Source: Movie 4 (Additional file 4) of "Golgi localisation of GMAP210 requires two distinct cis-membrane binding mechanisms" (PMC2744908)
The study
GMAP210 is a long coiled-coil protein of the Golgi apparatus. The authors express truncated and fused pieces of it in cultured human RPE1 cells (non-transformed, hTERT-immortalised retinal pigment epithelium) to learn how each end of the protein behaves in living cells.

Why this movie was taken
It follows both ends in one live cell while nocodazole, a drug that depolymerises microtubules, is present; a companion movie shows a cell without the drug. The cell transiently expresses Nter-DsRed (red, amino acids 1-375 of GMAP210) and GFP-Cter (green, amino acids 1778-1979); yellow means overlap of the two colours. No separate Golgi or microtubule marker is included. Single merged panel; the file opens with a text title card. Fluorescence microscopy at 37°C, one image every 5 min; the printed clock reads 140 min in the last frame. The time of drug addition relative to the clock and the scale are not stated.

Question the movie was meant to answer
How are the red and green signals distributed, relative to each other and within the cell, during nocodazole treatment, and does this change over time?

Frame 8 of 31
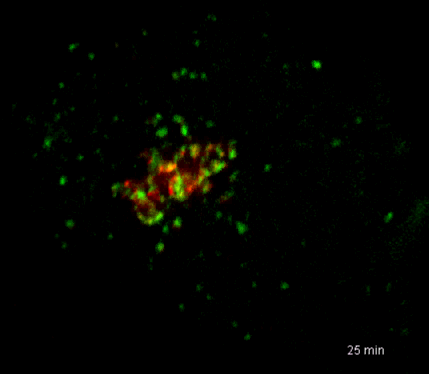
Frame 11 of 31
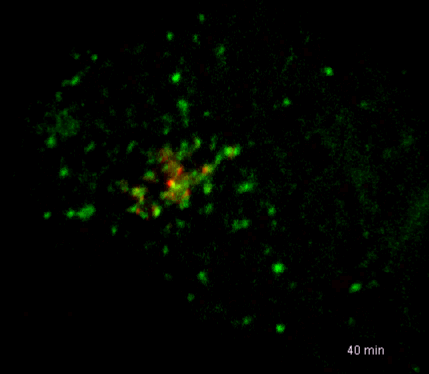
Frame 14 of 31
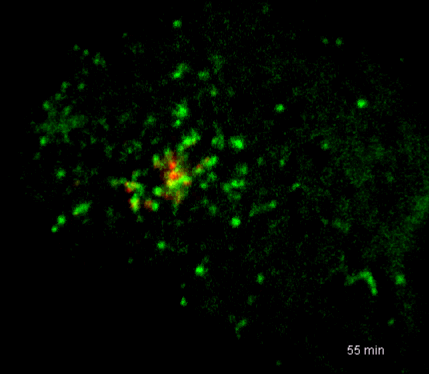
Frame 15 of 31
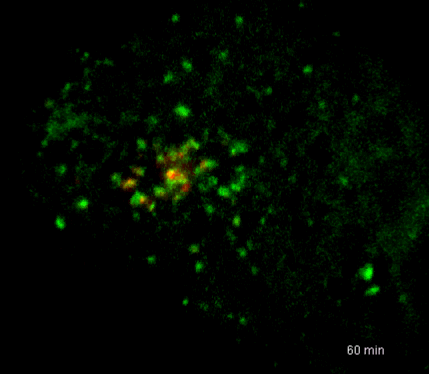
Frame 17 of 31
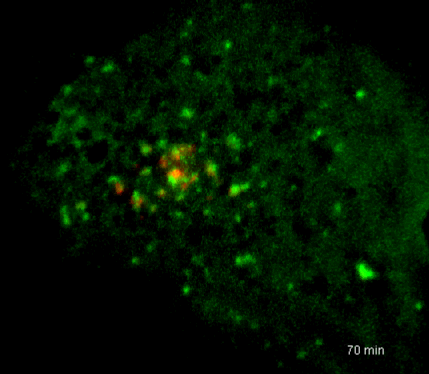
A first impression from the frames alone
A dim Nter haze with little Cter fills the spaces between Cter-rich Golgi elements and recurs as the Golgi breaks up. Frames: besides sharp Nter patches there is a softer Nter haze with little matching Cter. It lies in the ribbon interior at 25-35 min, between Cter lumps at 75-80 min and between the two lobes at 110 and 135 min. It is weak or absent in Nter-dim frames. Established: the GMAP210 N-terminus has an ALPS motif that senses highly curved, loosely packed membrane. Inference: the haze could be a crowd of unresolved vesicles or tubules trapped between cisternae that bind Cter. Such a cloud might help hold the remnant together when dynein can no longer gather it. Out-of-focus Nter patches are the main alternative.

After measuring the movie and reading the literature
Golgi haze: blur and contrast explain most
In one drug-treated cell a dim red glow does lie between brighter Golgi pieces, but blur from red patches could supply most of it and its lack of green depends strongly on how each frame was contrast-stretched, so a hidden cloud of vesicles is not shown, although a small real red-rich membrane pool is not excluded.

The claim needs raw z-stacks, fixed contrast and a vesicle marker; none exists here. One drug-treated cell was available.

GMAP210 has a head that prefers curved, loosely packed membrane (Nter, red) and a tail that sits along cis-Golgi cisternae (Cter, green). The first reader saw dim red haze with little green between Golgi pieces during nocodazole, and proposed trapped vesicles that help hold the remnant together.

The dim red is there in 7 of 7 frames checked. Is it a separate structure? Patches blurred like isolated red spots predict a median 74% of the red lying at least 2 pixels from any patch. The rest is one or two brightness steps. Added out-of-focus light and added true haze both reproduce it, so this test cannot separate them. The gap between the late lobes shows no clear excess (1 of 15 frames by the strict test).

Does it lack Cter? That depends on display. Red is stretched to maximum in 29 of 29 frames, and green background is cut to black in nearly all. Low-green haze is commonest when green is dim (rho -0.81), with no time trend. Giving the 70-min frame other frames' green scale raises it from 2% to 26-41%. The reverse swap erases it in 6 of 6 frames, though that is an extreme scale; milder swaps mostly only reduce it.

Several measurements go the other way. Red leftover exceeds green leftover in 29 of 29 frames, 28 of 29 in a common region, although the model over-predicts clipped green and nearly fits it in the one unclipped frame. Red fades more slowly from bright cores. Haze is relatively green-poor in 26 of 29 drug frames against 2 of 42 frames of one untreated cell. Haze spots stay redder in the next frame in 20 of 28 pairs. A small real component is therefore not excluded.

The source paper already reports Nter between Cter elements, seeming to bridge them, and at rims after nocodazole, and favours rims or tubules over vesicles. Its Figure 3B shows a dimeric form of the same motif outlining nocodazole elements. Later work shows the motif captures small liposomes at mini-stacks.

Commitment: blur plus contrast 60%; unresolved rims or tubules of the kind already proposed 27%; soluble or condensed pool 7%; vesicle cloud 6%. Seen: dim red and its dependence on display. Inferred: out-of-focus origin. Untested: membrane identity and any holding role.

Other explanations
1. Unresolved rims or tubules that bind Nter between Cter elements, as the authors propose: about 0.27. FOR: the five measurements against blur above; dimeric ALPS construct outlines nocodazole elements and is enriched where GM130 is excluded (Figure 3B); Nter lies at rims and bridges. AGAINST: no clear lobe-gap excess; green clipping may produce the red-green asymmetry (frame 17).
2. Vesicle cloud that helps hold the remnant together: about 0.06. FOR: ALPS of GMAP-210 captures small liposomes. AGAINST: no vesicle marker; source cites immuno-EM finding no GMAP210 on vesicles and says ALPS binds curved intra-Golgi membranes rather than vesicles. The holding role is untested.
3. Soluble or condensed Nter-DsRed near the Golgi: about 0.07. FOR: overexpressed full-length GMAP210 forms condensates. AGAINST: those are discrete round bodies; red just outside the envelope is only 0.2-5.6 levels.

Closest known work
PMC2744908 (source, opened) is nearest: same constructs and movie, Nter between and at the edges of Cter elements, as spots and bridges. Left as new: only a possible dim, relatively Cter-poor Nter signal under drug, unproven.
PMC4961469 (opened): ALPS of GMAP-210 and small liposomes co-localise at nocodazole mini-stacks; cites vesicle clusters on overexpression. Differs: perforated cells, liposomes, no live haze.
PMC4406126 (opened): states GMAP-210 tethers vesicles through ALPS; no haze.
PMC6294550 (opened): trafficking machinery at mini-stack rims; GMAP210 not in the passages returned.
PMC7589415 (opened): overexpressed golgins form condensates, pairs juxtapose; no haze.
PMC5267433, PMC9849145: search abstracts only.

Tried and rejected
Corrected on re-check: leftover haze is not mostly transient; it is redder than control in the next frame in 20 of 28 pairs. Green as a control for the blur model came out against my reading (red leftover greater in 29 of 29) and survived a common hull (28 of 29), but the model over-predicts clipped green, so it is not decisive. Correlation of leftover red with green was -0.16 to 0.11, uninformative. Lobe-gap excess: 1 of 15 frames by the strict sum. Red histogram swaps 27 to 25, 31 to 30 and 23 to 25 failed by lifting the black background (about 130,000 px) and are not used; 10 to 11 cut haze from 4140 to 1363 px and 25 to 27 from 1591 to 226 px. Time trend of low-green haze: none (rho -0.13, p 0.51).

